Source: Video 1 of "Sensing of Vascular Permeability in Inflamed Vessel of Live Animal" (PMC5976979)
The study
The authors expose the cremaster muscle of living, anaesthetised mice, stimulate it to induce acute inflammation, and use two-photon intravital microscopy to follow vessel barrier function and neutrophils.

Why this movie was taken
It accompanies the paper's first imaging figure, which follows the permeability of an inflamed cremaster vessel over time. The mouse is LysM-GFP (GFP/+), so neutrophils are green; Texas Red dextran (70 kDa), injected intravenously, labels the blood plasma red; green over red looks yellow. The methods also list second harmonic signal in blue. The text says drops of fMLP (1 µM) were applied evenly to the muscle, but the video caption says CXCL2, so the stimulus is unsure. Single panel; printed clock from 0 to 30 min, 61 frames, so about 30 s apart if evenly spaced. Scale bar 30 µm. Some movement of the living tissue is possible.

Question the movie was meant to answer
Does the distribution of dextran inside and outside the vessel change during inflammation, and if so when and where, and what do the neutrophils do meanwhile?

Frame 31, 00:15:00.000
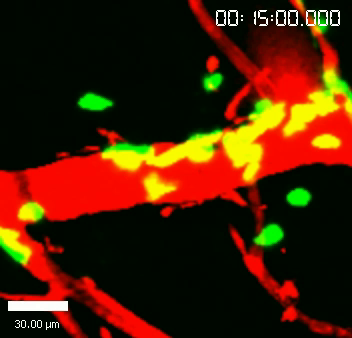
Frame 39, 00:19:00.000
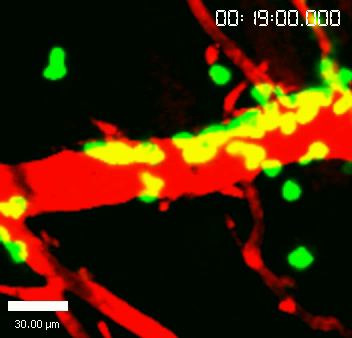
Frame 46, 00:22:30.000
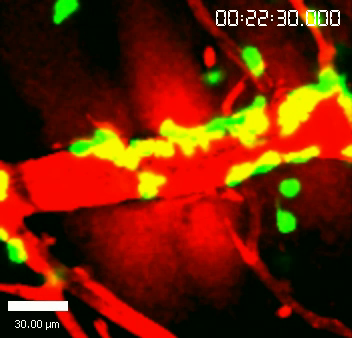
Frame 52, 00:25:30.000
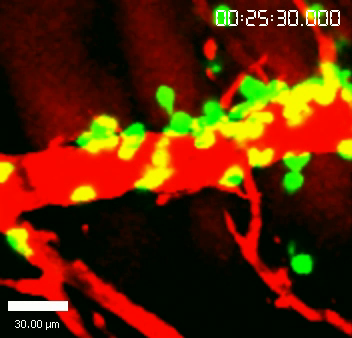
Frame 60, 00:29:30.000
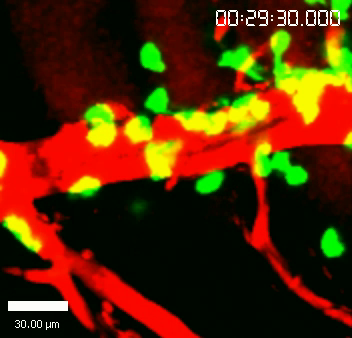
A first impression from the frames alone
Neutrophils form two layers at the wall and stay there for about 10 min before leaving in a wave. Seen: from about 13:30 a thin, flattened GFP layer free of dextran overlap lies along the outer edge of the dextran-overlapping cells and persists to about 22:30. From 24:00 several cells round up, protrude and leave. Known: neutrophils can cross endothelium and then crawl beneath it before passing pericytes and basement membrane. Inference: many cells may already have crossed the endothelium by 14-19 min, so the late exit wave may be release from the outer wall layers. That would explain why exit and dextran leakage are mismatched, since they would reflect different layers.

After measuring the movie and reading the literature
White cells pause outside the lumen before leaving
White blood cells gather along the outer face of an inflamed vein's wall and at least one, followed throughout, waits there about five minutes after a brief leak of plasma before leaving; the pause is known from earlier work, and the two separate layers first described were not shown.

The decisive test, depth with labelled endothelium and matrix, cannot be run: the movie is a flat, saturated view. My own one-row test also failed its control, because a known pair of stacked cells passes it in 194 of 226 columns.

What is seen is a neutrophil rim outside the plasma column. It is nearly absent from bare wall early (0.3%), grows from about 14 min, fluctuates, and reaches up to 81% cover late. It projects 2.5-3.5 um beyond the original dextran edge at 14-20 min while that edge hardly moves. A model produces this with abluminal cells and not luminal ones, so an abluminal place for most of the rim is a fair inference. Which sublayer is unknown.

Two continuous layers are not shown. A single early cell is 9.7 um deep and a known stack 15.8 um. The rim is 12.1 um, with 278 of 1333 columns above 15 um (64 of 844 at a stricter threshold). At the left it is one cell deep (11 of 439); toward the branch cells overlap (138 of 371).

Pausing before exit is clearest in one lower-wall cell traced through frames 1-29. Its dextran overlap is 0.61-0.88 up to 5:30, when a small plume appears beside it; overlap drops to 0.42 at 6:30; it stays on the wall and departs at about 11-13 min. Upper-wall tracks suggest the same, but crowded identities prevent counting, so 'many cells crossed by 14-19 min' is untested. The late wave is an increase, not a start: earlier exits occur, and the main one begins by 22:00-22:30.

The reader's mismatch between leak and exit holds in 4 of 5 plumes; one, at the upper wall at 22-23.5 min, coincides with an exit. The explanation, leak at the inner barrier and exit at the outer, fits one traced cell and is otherwise untested.

Video 2 shows the rim at its inflamed segment (19-37% against 0-2%, frames 1-24), but not the timing.

The source mentions a row on the outer surface and plots leakage only, including a small unexplained bump near 6 min. The same laboratory reported residence over 20 min and shared exits with better evidence; longer than 30 min was stated in 1995; leak during crossing under Rho block was reported in 2016. The central finding is known biology; a single leak-then-wait cell is all that is left.

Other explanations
1) Two true layers, luminal under abluminal: not excluded. Supported locally by depth above 15 um in 278/1333 columns (64/844 strict); weak at the left (11/439). About 25%, higher near the branch.
2) Luminal cells pushing plasma aside: notches in the dextran edge exist, but overhang and model argue against it for most of the rim. About 10%.
3) Saturation or blooming: rim survives stricter GFP or looser dextran thresholds, with cover down to 31-53% and 38-58% at frames 29-41. Explains some width. About 5%.
4) Drift or focus: bare-wall null 0.3%, drift up to about 28 px corrected, but residual jitter is visible in the frame-to-frame cover. About 5% for the rim.
5) Steady turnover with no pause: contradicted in the 1 cleanly traced cell, not excluded for the crowded upper wall. About 30% there.
6) Leak at 5:30 and the cell's change are coincidence or a small movement: n = 1, 30 s sampling. About 30%.

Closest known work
PMC6456621 (opened; same laboratory and preparation, fMLP/CXCL2): nearest. Neutrophils stay between endothelium and basement membrane with perivascular crawling over 20 min, then several share one exit within 5 min; shown with CD31 and electron microscopy. Same: pause and shared exit. Differs: no timing of dextran leak against these steps in the passages read.
PMC4737874 (opened): leakage during movement of neutrophils through endothelium when Rho is blocked, minimal leakage otherwise; leakage and transmigration sites and times often differ. Nearest for leak at crossing; differs by Rho block, and I read no account of a later wall pause there.
PMC2365620 (opened): stay between endothelium and basement membrane longer than 30 min, hamster cheek pouch.
PMC9672103 (opened): abluminal crawling about 20 min, exit hotspots near mast cells.
PMC3448630 (opened): accumulation at the basement membrane, exit through pericyte gaps.
PMC6303217, PMC3608600, PMC10431918, PMC12579809 (abstract openings only). 
LEFT AS NEW: at most one untreated-wall example of a leak at a cell's dextran-overlap drop, followed by about 5 min at the wall.

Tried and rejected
Contiguity of rim and overlap as proof of one row: rejected, fails on a known two-cell stack (194/226). Per-column persistence: too sensitive to jitter. Red-edge map at 22-23.5 min: leaked dextran, not wall movement. Plume peak column: captured by a perivascular structure at 227-229 in 6 of 7 frames. Red inside rim pixels, 38-100 of 255: nonzero, may be blur or underlying dextran, does not separate layers. Counting layers in green: saturated. Joint release of parked cells by a leak: 1 of 5 plumes, dropped.

